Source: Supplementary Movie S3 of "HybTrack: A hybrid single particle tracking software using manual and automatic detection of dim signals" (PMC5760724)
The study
The authors present a MATLAB program that follows single particles frame by frame, asking the user to click when automatic detection is ambiguous. They try it on β-actin mRNA in cultured live hippocampal neurons from MCP × MBS mice.

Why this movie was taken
It is an example of tracking very dim particles in one dendrite. Endogenous β-actin mRNA carries 24 MS2 stem-loops that bind MCP-GFP, so each mRNA is a bright spot over a background of free MCP-GFP. Wide-field GFP fluorescence, shown in grey, 20 fps for 75 s, played at 1.5 times real time; clock in seconds at top right. Upper panel: time-lapse image, coloured circles (red, green, blue) on the detected mRNAs. Middle: traces in the same colours over the time-averaged image. Lower: traces over the kymograph (position against frame number). Axes are in pixels; no micrometre scale is given. No drug treatment is stated for this movie.

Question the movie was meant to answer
Can individual dim mRNAs be followed through the recording, and how does each one move along the dendrite?

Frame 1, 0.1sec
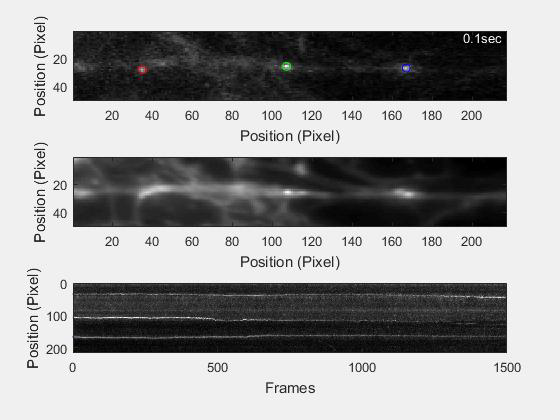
A dendrite of a cultured hippocampal neuron is holding individual β-actin mRNAs far from their site of transcription in the nucleus, where they can supply actin locally. Each endogenous transcript carries 24 MS2 stem-loops that bind MCP-GFP, so many fluorophores gather on one RNA, while unbound MCP-GFP fills the cytoplasm and dimly outlines the dendrite and neighbouring neurites in the time-average.

In other neuronal work, β-actin mRNA travels in ribonucleoprotein particles with proteins such as ZBP1. Kinesin and dynein carry these along microtubules in short runs either way, between long rests when the particle is tethered or jiggles in a confined space. The test here is whether such dim particles can be followed one by one to tell these states apart.

At 0.1 s three mRNAs lie well apart along one shaft: one in the stretch crossed by many neurites, the brightest in the middle, and one in the sparser stretch beyond. A single frame cannot show motion, but the kymograph, already drawn for the full 75 s, has three nearly flat lines with small shifts, so these RNAs probably spend most of the recording anchored or confined. The soma's direction is unmarked, so movement cannot be called outward or inward.

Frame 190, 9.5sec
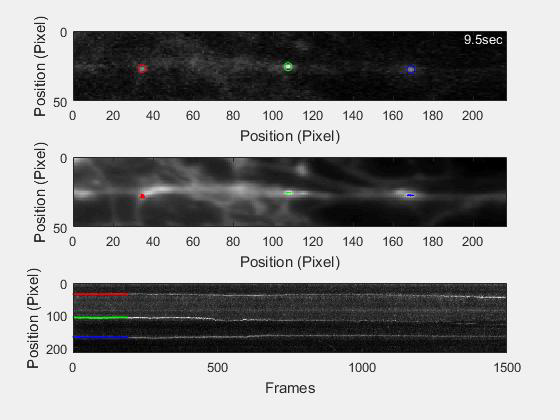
All three β-actin mRNAs stay confined for these 9.5 s, with no directed run. The middle mRNA covers nearly its full range along the shaft within the first 1.7 s and its trace hardly widens afterwards. A freely diffusing particle would keep spreading, so this plateau points to tethering or caging, which supports the earlier reading of anchored particles. The far mRNA is looser: after an early shift of about two pixels it keeps drifting slowly outward to about 7.4 s, then comes partly back, so its pocket or tether allows slower wandering and its limit is not yet clear. The holding agent is probably cytoskeletal, perhaps actin, or the RNA may be held by ribosomes or crowded cytoplasm; the movie does not separate these.

The mRNA in the crowded stretch jiggles along the shaft no more than localization error would produce, although it shifts a pixel or two across it between about 6 and 9 s. It almost fades into free MCP-GFP at 4.7 s and is clear again by 6.4 s in nearly the same place, so the transcript was probably not lost; a small shift out of focus or photon noise would explain the dip.

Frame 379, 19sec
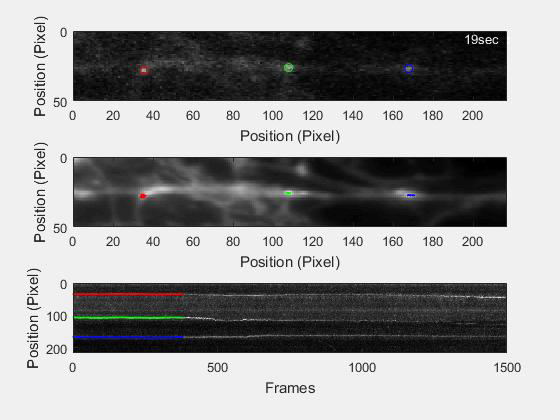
All three β-actin mRNAs stay confined for another 9.5 s, so the caging now holds for 19 s with no motor-driven run. The far mRNA shows how loose that caging can be: it drifts about two pixels along the shaft to its farthest point near 13.5 to 14.3 s, then slips back about three, to rest by about 17.5 s slightly short of where the interval began. The excursion unfolds over seconds and is several times larger than the frame-to-frame jitter, so it is real movement and not localization error. A slow excursion that reverses suits a particle on a flexible tether or in a narrow pocket of cytoplasm.

The mRNA in the crowded stretch again nearly sinks into free MCP-GFP at 15.8 s, then is bright at 17.3 s in the same place. Because its signal recovers, bleaching or RNA decay cannot explain the dips; small focal shifts or photon noise probably do. The middle mRNA looks dimmer at 17.3 and 19 s but is still distinct at its usual site, so that transcript has not been lost.

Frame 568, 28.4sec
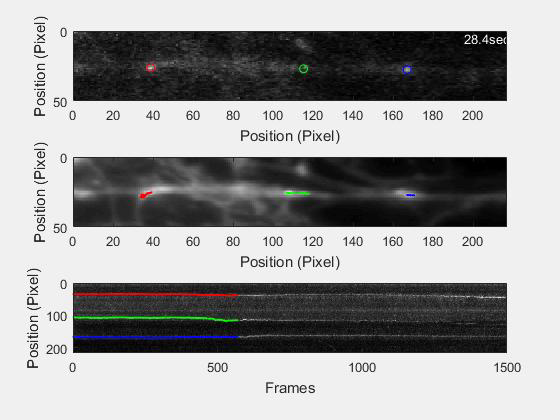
The middle β-actin mRNA leaves its confined spot and moves along the shaft toward the far mRNA in short hops. It barely shifts until about 22.5 s, edges forward two pixels by 23.3 s, jumps three or four within about 0.3 s near 24.2 s, rests for more than a second, then hops again to its farthest point near 26.3 s before easing back a pixel or two. It ends about eight pixels from where it began. Quick one-way hops after 20 s of caging suggest the tether released and a motor pulled the particle briefly along a microtubule, though diffusion into neighbouring pockets could also cover so short a distance. Its MCP-GFP spot weakens from about 26 s and is almost lost at 28.4 s, so individual late positions are uncertain.

The mRNA in the crowded stretch moves three or four pixels the same way, following the bend of the neurite, and it starts first, at about 20.5 s, perhaps as its anchor slips or is dragged. The far mRNA stays within its old range and the surrounding neurites do not shift, so drift of the field or dendrite cannot explain these moves. The two transcripts move at different moments, which fits separate releases, but a shared local cause is not excluded.

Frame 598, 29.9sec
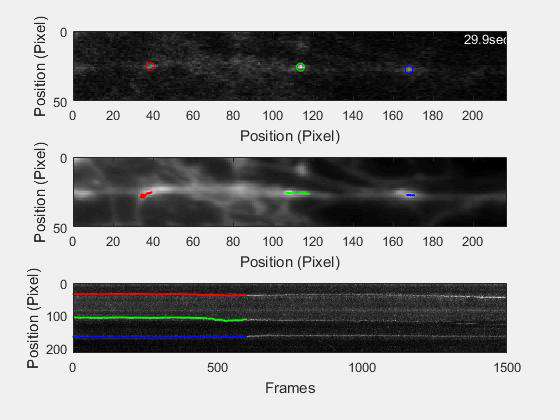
The middle β-actin mRNA slips back two or three pixels toward its first anchoring site at about 29.3 s, then stays about six or seven pixels from that site without running on. Its MCP-GFP signal, almost lost at 28.4 s, returns within a few tenths of a second and is bright from about 29.4 s, so the transcript was not degraded or bleached; it was probably briefly out of focus. The backward step is probably real, because the kymograph holds a line at the more forward position until about 29.2 s and then a brighter one further back. A small recoil after a forward hop fits a ribonucleoprotein caught again on an elastic tether or in a local pocket, though the interval is too short to prove re-anchoring.

The mRNA in the crowded stretch holds the position it crept to, and the far one stays within its old range, so neither shows a new move.

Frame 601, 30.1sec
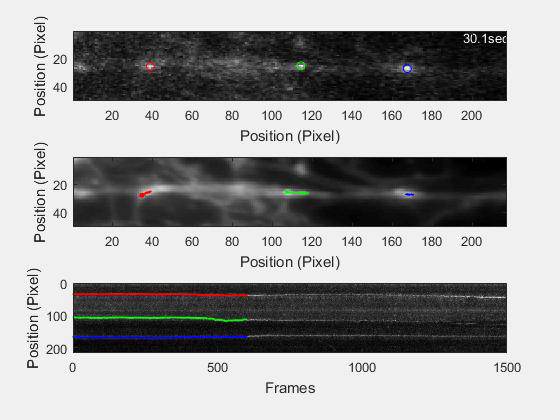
All three β-actin mRNAs stay where they were. Over 0.2 s none moves by more than about a pixel along the shaft, which is no larger than the localization error. The middle mRNA is still about seven pixels beyond its first anchoring site, which is compatible with recapture after its short run, but so brief an interval adds almost nothing to the case for a new tether.

The crowded-stretch and far mRNAs look brighter against a background that has also become brighter and grainier, while the middle one looks dimmer. The display has probably been rescaled (the axes are redrawn too), so this does not show more MCP-GFP binding to the transcripts or a rise in free MCP-GFP. The change in which mRNA looks brightest is the same kind of flicker seen earlier, probably from photon noise or small focal shifts, and does not mean RNA was gained or lost.

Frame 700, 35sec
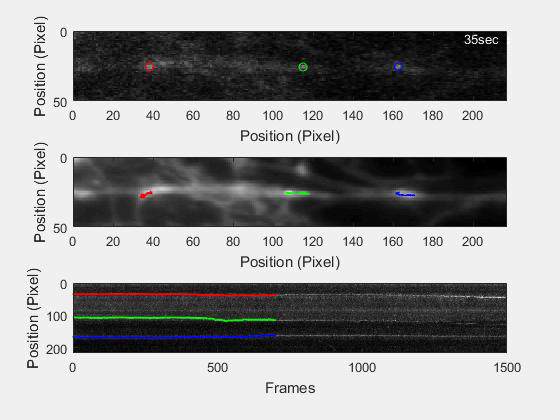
The far β-actin mRNA now gives up the site it had held and moves about five pixels along the shaft toward the middle mRNA, opposite to the middle one's earlier move. It does so in two parts: about three pixels within the first 0.8 s, a near rest until about 32.3 s, then two or three more by 33.8 s, when it also shifts a pixel or two across the shaft. It then eases back about a pixel. The other two stay put and the surrounding neurites do not move, so field drift cannot explain it.

A quick shift, a rest and a second shift could be brief motor pulls, since dendritic microtubules are known to have mixed polarity and carry cargo both ways. Steps this small also suit a slipping tether or diffusion into an adjoining pocket, and the sideways component favours a change of pocket. It is too soon to say whether the RNA has been recaptured.

The middle mRNA stays within a pixel or two of its new site for these 5 s, strengthening the case for re-anchoring. The crowded-stretch mRNA also holds; the MCP-GFP spots dim late in the interval but remain traceable.

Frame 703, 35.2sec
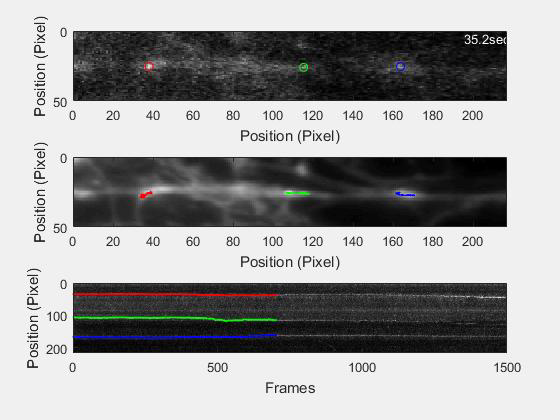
All three β-actin mRNAs hold their places over this 0.2 s. The far mRNA is marked about one pixel back toward its old site, continuing the slight easing seen at 35 s, but its MCP-GFP spot is now faint and spread into the surrounding haze, so this step is within localization error. It has not returned to its old anchoring site, which fits a particle jiggling within a new pocket or on a slack tether, though so short an interval cannot separate that from free diffusion.

The crowded-stretch mRNA stands out more sharply at the same position, and the middle one stays at its new site. The background has brightened and become grainier throughout, as it did at 30.1 s, so the display was probably rescaled; the brighter spot is not evidence of more MCP-GFP loading onto that transcript.

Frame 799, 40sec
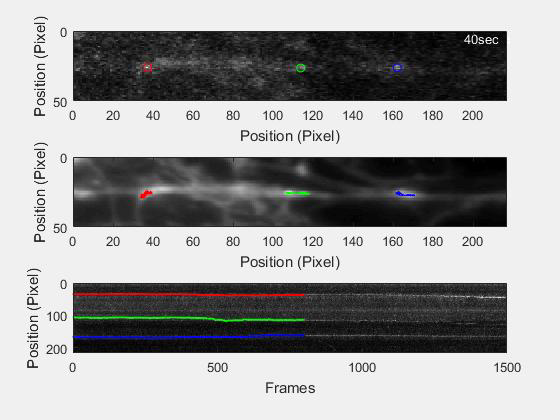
All three β-actin mRNAs are confined again over these 4.8 s with no directed run. The far mRNA is the informative one: instead of returning to the site it held for 30 s, it stays one or two pixels from where its move ended and retraces the same short stretch. This supports recapture, by a new tether or a neighbouring pocket, over a drift that was merely paused.

The middle mRNA keeps its new site to within about a pixel. A larger shift at about 38.3 s lasts only a moment and is no more than a flicker in localization. It has now stayed there for about 10 s, so the earlier move looks like one short relocation between two anchoring sites.

The crowded-stretch mRNA slips back a pixel or two by 36.8 s, then holds. Its MCP-GFP signal is weak from 37.6 to 39.2 s but distinct at 40 s in the same place, so the transcript persists, although its positions during the dim spell are less certain.

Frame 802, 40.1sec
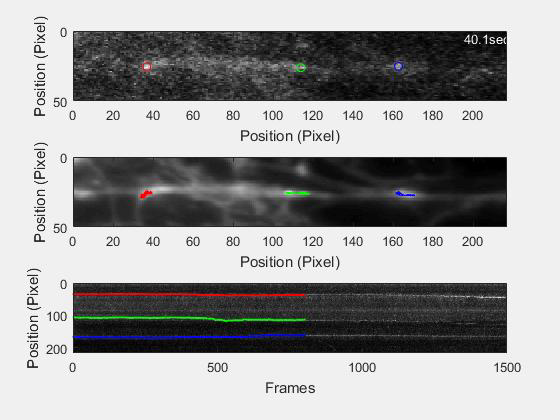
All three β-actin mRNAs remain confined, and none moves by more than about a pixel in 0.1 s, which is within localization error. Each ribonucleoprotein is probably still held by its tether or local pocket. The middle and far transcripts keep the sites they reached after their earlier shifts, but so short an interval adds little to the evidence for recapture.

The crowded-stretch mRNA makes a broader, clearer MCP-GFP spot at the same place, confirming that this transcript survived the dim spell before 40 s and that its position now is reliable. This does not show extra MCP-GFP binding, because the background becomes brighter and grainier along the whole dendrite at the same moment. Similar jumps came at 30.1 and 35.2 s, and this roughly 5 s spacing suggests display scaling or video encoding rather than a change in free MCP-GFP. The middle and far spots stay faint, so their sub-pixel shifts carry no biological meaning.

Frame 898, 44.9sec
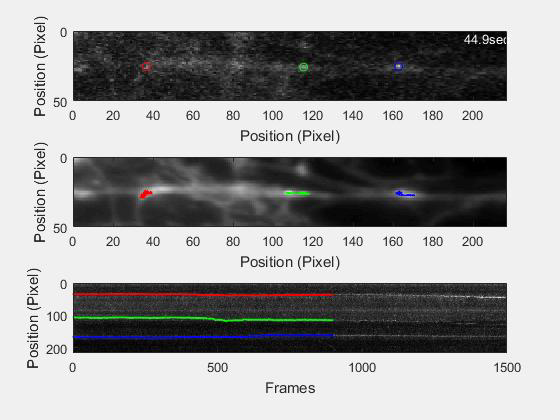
A fourth MCP-GFP spot, which carries no marker, makes the first sustained run of the recording. It comes into view at about 42.5 s on the thin neurite that slants in to join the shaft beyond the far mRNA, and it follows that neurite steadily toward the junction, staying on its path and never turning back. By 44.8 s it has covered some 25 to 30 pixels and is speeding up. Sustained, one-way, accelerating movement along a neurite is what motor transport on microtubules would produce and is unlike anything the three marked particles do. The spot is probably another β-actin ribonucleoprotein. In dissociated hippocampal neurons, β-actin ribonucleoproteins switch between long rests and runs at about 1 µm/s that depend on intact microtubules (PMC5783941). Without a length scale, the speed here cannot be compared directly.

The three marked β-actin mRNAs stay confined meanwhile, moving back and forth by only a pixel or two. The far mRNA has kept its new site for about 10 s and the middle one for about 15 s, so both were probably recaptured, although the movie does not show what holds them. The crowded-stretch mRNA's brief backward marks near 41.8 s fall where its spot barely rises above free MCP-GFP, so localization error could explain them.

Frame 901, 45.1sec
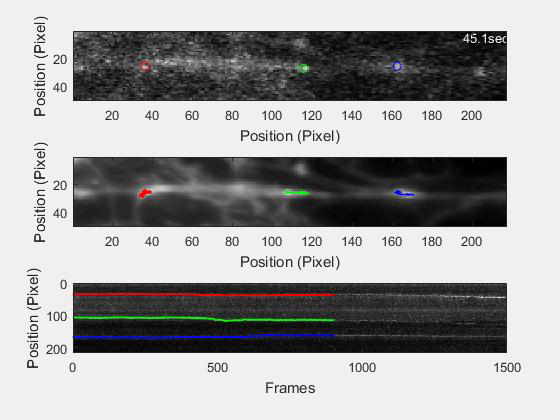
The unmarked MCP-GFP spot keeps running. Between 44.8 and 45.2 s it passes from the slanting neurite into line with the thin shaft beyond the far mRNA, advancing several pixels in a fraction of a second along the path it has followed since it appeared. Because it has moved in one direction through successive frames, it is a real particle in transit, probably a β-actin ribonucleoprotein carried by motors, and not noise or a clump of free MCP-GFP. Whether it has entered the same dendrite or merely crosses it cannot be told from wide-field images.

All three marked β-actin mRNAs stay confined over the same 0.2 s, with no step larger than about a pixel, which is within localization error. The contrast within one field suggests that transport is available while these transcripts remain held.

The background grows brighter and grainier along the whole dendrite, as at 30.1, 35.2 and 40.1 s; this regular recurrence points again to display or encoding changes, not new MCP-GFP binding.

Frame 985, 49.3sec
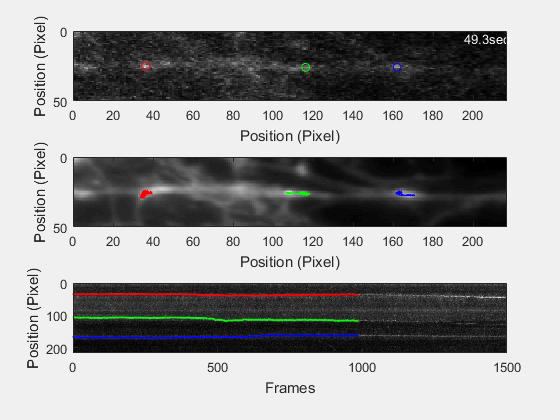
The unmarked MCP-GFP spot runs on along the shaft and out of view by about 45.6 s, moving fastest at the end. It has covered about 40 pixels in 3 s, roughly half as fast again as its early pace by its average speed, which fits a motor-driven ribonucleoprotein that never paused while visible. Its disappearance therefore reflects departure, not fading.

All three marked β-actin mRNAs stay confined for these 4.2 s. The middle transcript is marked one or two pixels further toward the far one from about 45.2 s and remains there until the end of the interval, so its pocket or tether allows a small lasting shift, though its spot is now so faint that this is unproven. The crowded-stretch one slips back a pixel by about 47 s and returns by 49.3 s, a reversal small enough for localization error to explain much of it.

The far mRNA has held its site for about 14 s, and the middle one has stayed within two or three pixels for over 19 s. Dwells much longer than the moves themselves strengthen the case for recapture.

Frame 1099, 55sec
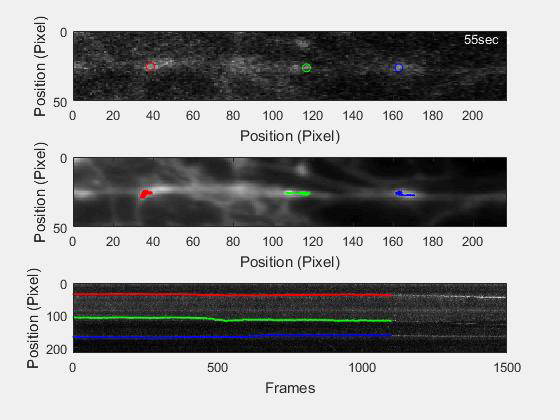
All three β-actin mRNAs stay confined for another 5.7 s, with no motor-like run. The middle and far transcripts shift by only a pixel or two, so they have now kept their new sites for about 25 s and 20 s. Dwells this long beside moves of a few seconds support recapture, though not what does the holding.

The crowded-stretch mRNA rocks back and forth by one to three pixels until 53 s, then is marked further along the neurite at 54.1 and 55 s, about three pixels in all, at the forward edge of its earlier range. This may be the start of the creep its kymograph line suggests, as its anchor slips or is gently pulled. However, its spot is distinct at 50.2 and 53 s but barely rises above free MCP-GFP at 55 s, where the brighter shaft just ahead could bias localization. A real release would need the RNA to stay forward once its signal recovers.

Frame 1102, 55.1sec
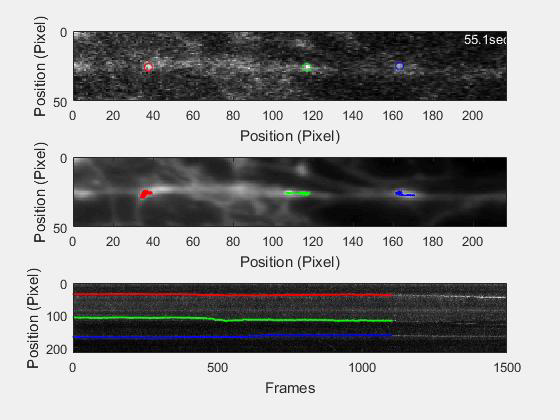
All three β-actin mRNAs stay confined over this 0.1 s, with no step along the shaft larger than about a pixel, which is within localization error.

The crowded-stretch transcript is the useful one. Its MCP-GFP spot, almost lost in free MCP-GFP at 55 s, is now compact and distinct, and it lies only about a pixel back from the forward position marked then. Most of the small forward shift therefore seems real and not a bias toward the brighter shaft ahead, though part of it may have been. Because it remains within the range it has already explored, this could still be ordinary jiggling on a slack tether, and release is not yet shown.

The middle mRNA is also clearer at its usual site, confirming that it is still held there. The background becomes grainier along the whole dendrite, as in the earlier jumps at about 5 s multiples, so the brighter spots do not show extra MCP-GFP binding.

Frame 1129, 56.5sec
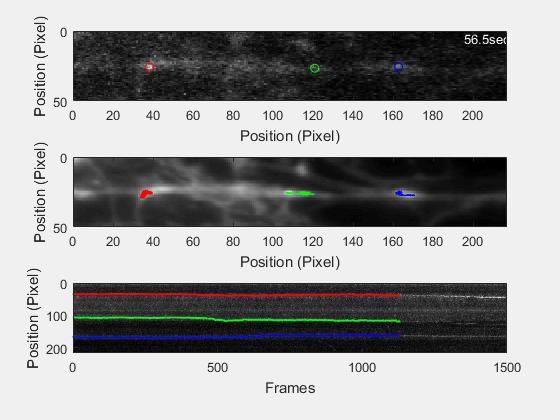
The middle β-actin mRNA begins to move beyond the site it has held for over 25 s, shifting three or four pixels further toward the far mRNA, the same direction as its first relocation. It only rocks by a pixel or two until 55.7 s, then is marked further along at 56 s, eases back about a pixel, and reaches its most forward position yet at 56.5 s. This uneven advance suggests a slipping tether or a neighbouring pocket more than a steady motor run, though a brief motor pull remains possible. Its MCP-GFP spot is distinct until 55.7 s but almost lost afterwards, so the new position is uncertain and needs confirming when the signal recovers.

The crowded-stretch mRNA keeps its forward position within about a pixel, and its spot stays visible at 56 and 56.5 s, so its small advance looks real, although it is still within its old range. The far mRNA holds its site, so field drift is not responsible.

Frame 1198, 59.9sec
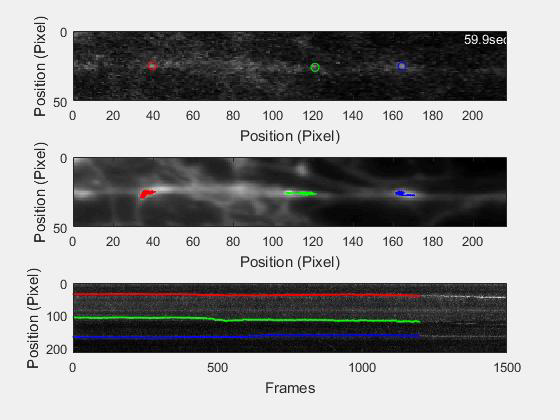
The middle β-actin mRNA does not run on. On average it stays two or three pixels beyond its old dwelling site, and the kymograph keeps a weak line at that forward position, so a small forward shift has probably lasted. The marker swings back and forth by three or four pixels around it, touching the old site at about 58.1 s and the forward limit at 59.9 s, but the MCP-GFP spot has sunk to the level of empty dendrite in single frames, so most of that swing is probably localization error. A slack tether or a lengthened pocket would fit; neither a clean release nor a steady motor pull is shown.

The crowded-stretch mRNA has kept its advanced position and is marked about a pixel further on from 58.1 s, lengthening its trace very slightly. This fits a slow slip of its anchor, but its spot has weakened into free MCP-GFP, so so small a gain is unproven.

The far mRNA, still distinct, shifts about a pixel or slightly more back toward its first site at about 57 s and keeps that shift, so its hold is yielding a little while it remains confined.

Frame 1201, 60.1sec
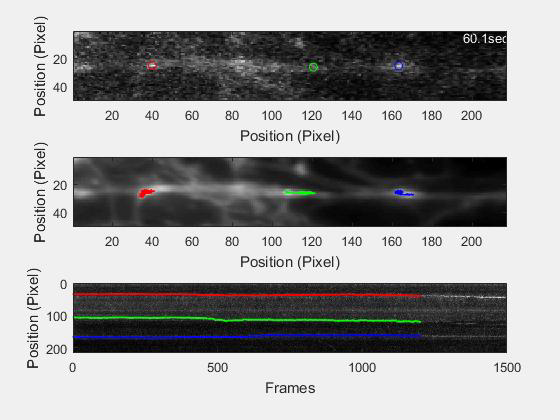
All three β-actin mRNAs stay confined over this 0.2 s, and none moves more than about a pixel along the shaft, which is within localization error.

The crowded-stretch mRNA is the informative one. Its MCP-GFP spot, weak at 59.9 s, is now compact and distinct at the same forward position, so the advance since about 54 s was not an artefact of tracking a faint signal. A position kept for several seconds fits slow slippage of its anchor or gentle pulling, but a slack tether stretched to one end remains possible.

The far mRNA is also clearer and lies about a pixel back toward the middle one, so it remains near its recaptured site. The middle mRNA stays near its forward limit but is barely above free MCP-GFP, leaving its resettling unproven. The background becomes brighter and grainier throughout, as at earlier 5 s multiples, so the sharper spots do not show extra MCP-GFP binding.

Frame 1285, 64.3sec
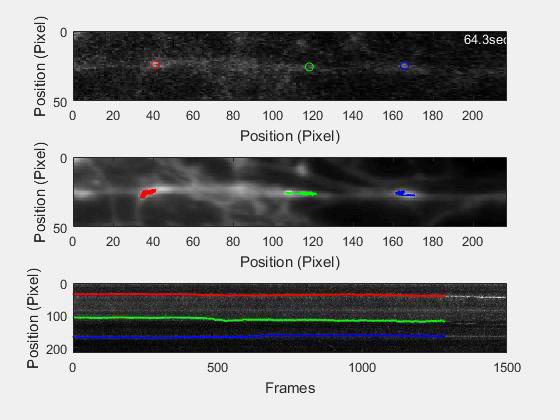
The far β-actin mRNA yields a little more: it eases about another pixel back toward its first site, so that since about 56.5 s it has undone roughly half of its earlier creep. The shift is gradual and small at every moment, so a yielding tether or diffusion in a shared pocket fits better than a motor run, and its recaptured site is looser than it seemed.

The middle mRNA cannot be placed well. Its marker falls back a pixel or two from its forward limit and wanders by as much either way, but no MCP-GFP spot stands above the free MCP-GFP of the shaft, even when these seconds are averaged. The wandering therefore says little about the tether; the transcript may be out of focus or too dim, and neither a second relocation nor a return to the old site is shown.

The crowded-stretch mRNA keeps its advanced position, with a distinct spot at 62.9 s, and is marked about a pixel further on by 64.3 s. A gain this small fits continued slippage of its anchor but is close to the scatter of its positions.

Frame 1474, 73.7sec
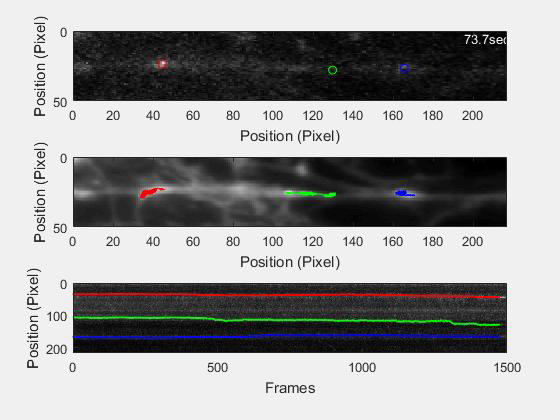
The middle β-actin mRNA finally leaves its second site. It advances seven or eight pixels toward the far mRNA between about 65.2 and 65.9 s, holds there for nearly four seconds, then hops about three more at about 69.9 s and stops again. The first hop is well supported: signal disappears from the old position in the kymograph and a line appears at the new one from about 66 to 69.8 s, with a compact MCP-GFP spot, clearest near 68.9 s. The second is weaker: the spot is lost at 70 to 71 s, and only a faint line lies at the newer position afterwards. Fast one-way hops, each under a second and separated by rest, suggest release, a brief motor pull and recapture, though diffusion between pockets remains possible. A slack tether at the old site no longer explains its position. The spot was too dim between 56 and 65 s to be certain that this is the same transcript.

The crowded-stretch mRNA holds until about 69.2 s, then advances about three pixels in half a second, beyond its old range, and stays. Its distinct spot makes this a well-supported hop. It comes just before the middle one's second hop, but the far mRNA and the surrounding neurites stay in place, so drift of the field or of the whole dendrite is unlikely.

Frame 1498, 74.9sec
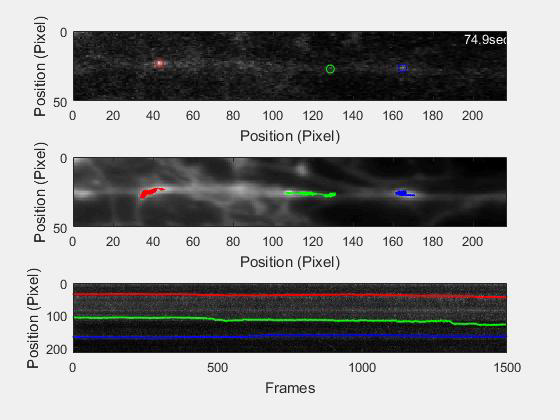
All three β-actin mRNAs end the recording confined, with no directed run over the last 1.2 s. Each is marked no more than about a pixel or so back toward the crowded stretch, which is within localization error, and the surrounding neurites do not move.

The crowded-stretch mRNA keeps a distinct spot beyond its old range, so its late advance has lasted about 5 s, supporting a slipped anchor or recapture after a pull. The middle mRNA is hard to see in any one frame, but a faint line at its latest position persists in the kymograph to the end, so it has probably been held there for the last few seconds.

The far mRNA now lies within about two pixels of the site it held before its creep, so that creep looks more like an excursion in one wide pocket or on a loose tether than a lasting relocation.

Over 75 s, these transcripts mostly dwell and shift only briefly, and only the middle one travels about 20 pixels. Long rest is typical: in cultured mouse hippocampal neurons about 82% of β-actin trajectories contained no run in a minute of imaging (PMC10946522). The unmarked spot that crossed the far neurites in about 3 s shows that fast transport goes on nearby.

